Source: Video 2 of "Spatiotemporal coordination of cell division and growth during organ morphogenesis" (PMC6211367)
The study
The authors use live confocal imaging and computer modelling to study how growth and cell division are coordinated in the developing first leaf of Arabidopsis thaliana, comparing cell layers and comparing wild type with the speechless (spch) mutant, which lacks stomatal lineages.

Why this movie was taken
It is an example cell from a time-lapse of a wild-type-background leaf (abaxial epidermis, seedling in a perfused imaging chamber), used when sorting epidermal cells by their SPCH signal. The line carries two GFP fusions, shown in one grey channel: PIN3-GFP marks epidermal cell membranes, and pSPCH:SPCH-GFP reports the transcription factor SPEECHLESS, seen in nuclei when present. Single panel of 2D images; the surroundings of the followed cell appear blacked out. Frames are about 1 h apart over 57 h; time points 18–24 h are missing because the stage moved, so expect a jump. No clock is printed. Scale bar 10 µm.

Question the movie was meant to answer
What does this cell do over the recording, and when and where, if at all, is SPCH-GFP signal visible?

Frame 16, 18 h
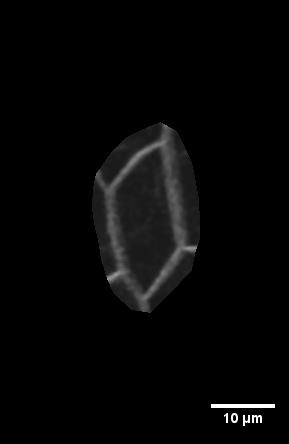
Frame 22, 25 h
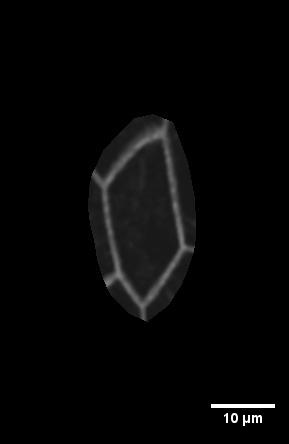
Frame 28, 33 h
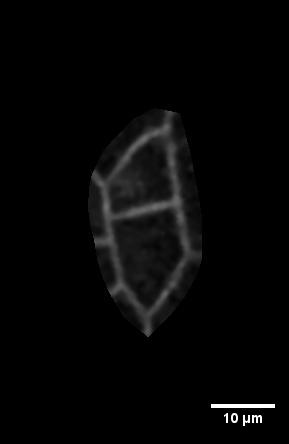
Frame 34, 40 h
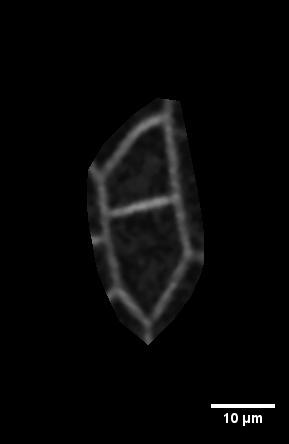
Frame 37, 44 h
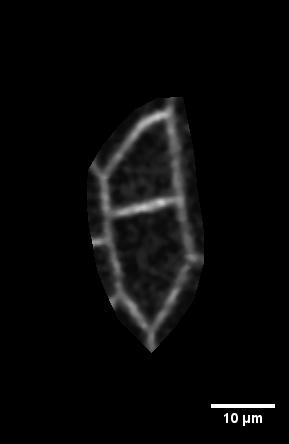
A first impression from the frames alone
Both SPCH-positive daughter nuclei sit on the same flank, away from the new wall, one image after division. Frames: at frame 25 the only candidate nuclear region is an irregular mid-cell patch. At frame 26, the first image with a complete partition, the upper nucleus lies against the upper vertex of one flank. The lower nucleus lies near the older neighbour junction on that same flank. By eye the upper nucleus is about 3.5 µm from the partition and the lower about 8-9 µm, so the nuclei are roughly 12 µm apart. Knowledge: reforming nuclei normally start close to the phragmoplast, and stomatal-lineage cells show polarity-guided nuclear migration after division. Inference: the nuclei moved rapidly, mostly away from the partition in the larger daughter, and shared a lateral bias. A fully random position would not favour one flank in both daughters, but two nuclei are too few to exclude chance. The notes describe the spots but not this placement.

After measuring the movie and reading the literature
Sister nuclei briefly share one side after division
Just after a leaf skin cell divides, both new nuclei lie near the same side wall, as in one of two measurable divisions of a companion movie, and an off-centre division apparatus or chance explains this at least as well as guided movement away from the new wall.

When the cell in this movie divides, its two new nuclei briefly show SPEECHLESS, and both lie near the same side wall. In frame 26 they stand well above the background found by the same search in later frames. They are about 2.5 and 2.7 µm from the left flank and 4.1 and 8.1 µm from the partition at every threshold tried, in a cell 10.6 µm wide, 12.3 µm apart. This is one division. The lower nucleus is firm in frame 26 only; in frame 27 half the settings lose it.

The cause is untested: nothing here marks spindle, cell plate, polarity or depth. The claim of rapid movement away from the partition does not hold up. Each nucleus is near the mid-length of its daughter, only the lower lying beyond its cell's centroid. Frames 24 and 25 are nearly the same picture and the next step is large, so the interval is uncertain.

The companion stomatal-lineage movie has two measurable divisions. In the first, both daughters are 2.6 and 3.3 µm from one flank and 8.0 µm apart before any wall is visible. They then come within about 6 µm; one moves well back across the cell (5.2 µm) and the other only slightly (4.1 µm). In the third, the nuclei are again far apart first and then closer, but sit near mid-width, in a cell hardly wider than they are. So the shared flank appears in 2 of 3 divisions over both movies, a count that chance could give. Wide separation before the wall shows appears in both companion divisions; in the main movie that stage was not caught and the nuclei did not approach by frame 27.

The simplest account, inferred, is an off-centre division axis whose offset both sisters share. Chance is the main rival, then projection of a curved surface. Guided migration is least favoured: the authors present this cell as their non-stomatal example, and the known polarity crescent passes to one daughter.

In the passages and figures examined, the paper says nothing of nuclear position. The nearest paper opened shows polarity-directed nuclear migration before asymmetric divisions; the probable closest could not be opened. What remains is one small new instance of nuclear placement. Filming many divisions every few minutes in 3D, with nuclear and microtubule markers, would settle it.

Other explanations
1. Chance position after division, from vacuole or streaming, no shared axis. For: one event, two nuclei; two independent nuclei share a side half the time; 2 of 3 measurable divisions with a shared side is not unusual. Against: near-equal offsets. About 0.28.
2. Guided nuclear migration after division toward that flank, by polarity or by the neighbour's new junction (first reader). For: polarity-directed nuclear migration is established in stomatal-lineage asymmetric divisions. Against: no polarity marker; the authors use this cell as their non-stomatal example; the polarity crescent passes to one daughter, not both; S1 nuclei are far apart before the wall shows; the neighbour junction is one coincidence and surroundings are blacked out. About 0.1.
3. Projection effect. Stacks of a curved surface were flattened to 2D, so deep nuclei or slanted walls could look lateral. For: no depth. Against: walls are sharp in frames 26-29 and the upper nucleus shifts without matching wall change. About 0.12.

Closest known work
Nearest opened: PMC8512303 (passages): BASL before division directs nuclear migration in stomatal-lineage asymmetric divisions, scored with a nuclear marker. Same organ system and nuclear displacement; differs in being before division and in asymmetric divisions. What is left as new is small: one non-stomatal division with both sisters on one flank.
PMC10328556 (passages): polarity-directed nuclear migration helps set the division site; nothing on sisters sharing a flank in passages read.
PMC7674273 (Muroyama 2020, opposing nuclear migrations): tried, not in the open collection; known by title from a reference list; probably the closest for movement after division.
PMC10360171 (passages): maize leaf epidermal divisions, normal telophase; no lateral offset in passages read.
PMC5997327 (passages): radial microtubules link nucleus to cortex after cytokinesis; possible basis for re-centring.
PMC12058911 (passages): telophase actin in tobacco cells; no flank bias.
Off-centre ('polarized') cytokinesis in vacuolate Arabidopsis cells (Cutler and Ehrhardt 2002) is recalled only; a title search did not find it.

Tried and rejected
Noise: rejected at frame 26. Rapid migration away from the partition: not supported (near mid-length; frames 24 and 25 near-duplicates; S1 nuclei apart before the wall shows). A general side bias: not supported, S1's third division lacks it. Clean re-centring: weakened; automatic centroids give less than my by-eye values (3.6-4.0 not 4.9 in frame 29; S1 right nucleus 3.4 and 4.1, not 3.7 and 4.8). Lower nucleus in frame 27: unstable, two of four settings fail. Outline area as a clock: rejected, the crop is redrawn in steps. Interior texture correlation after frame 26 is inflated by the partition and was not used.

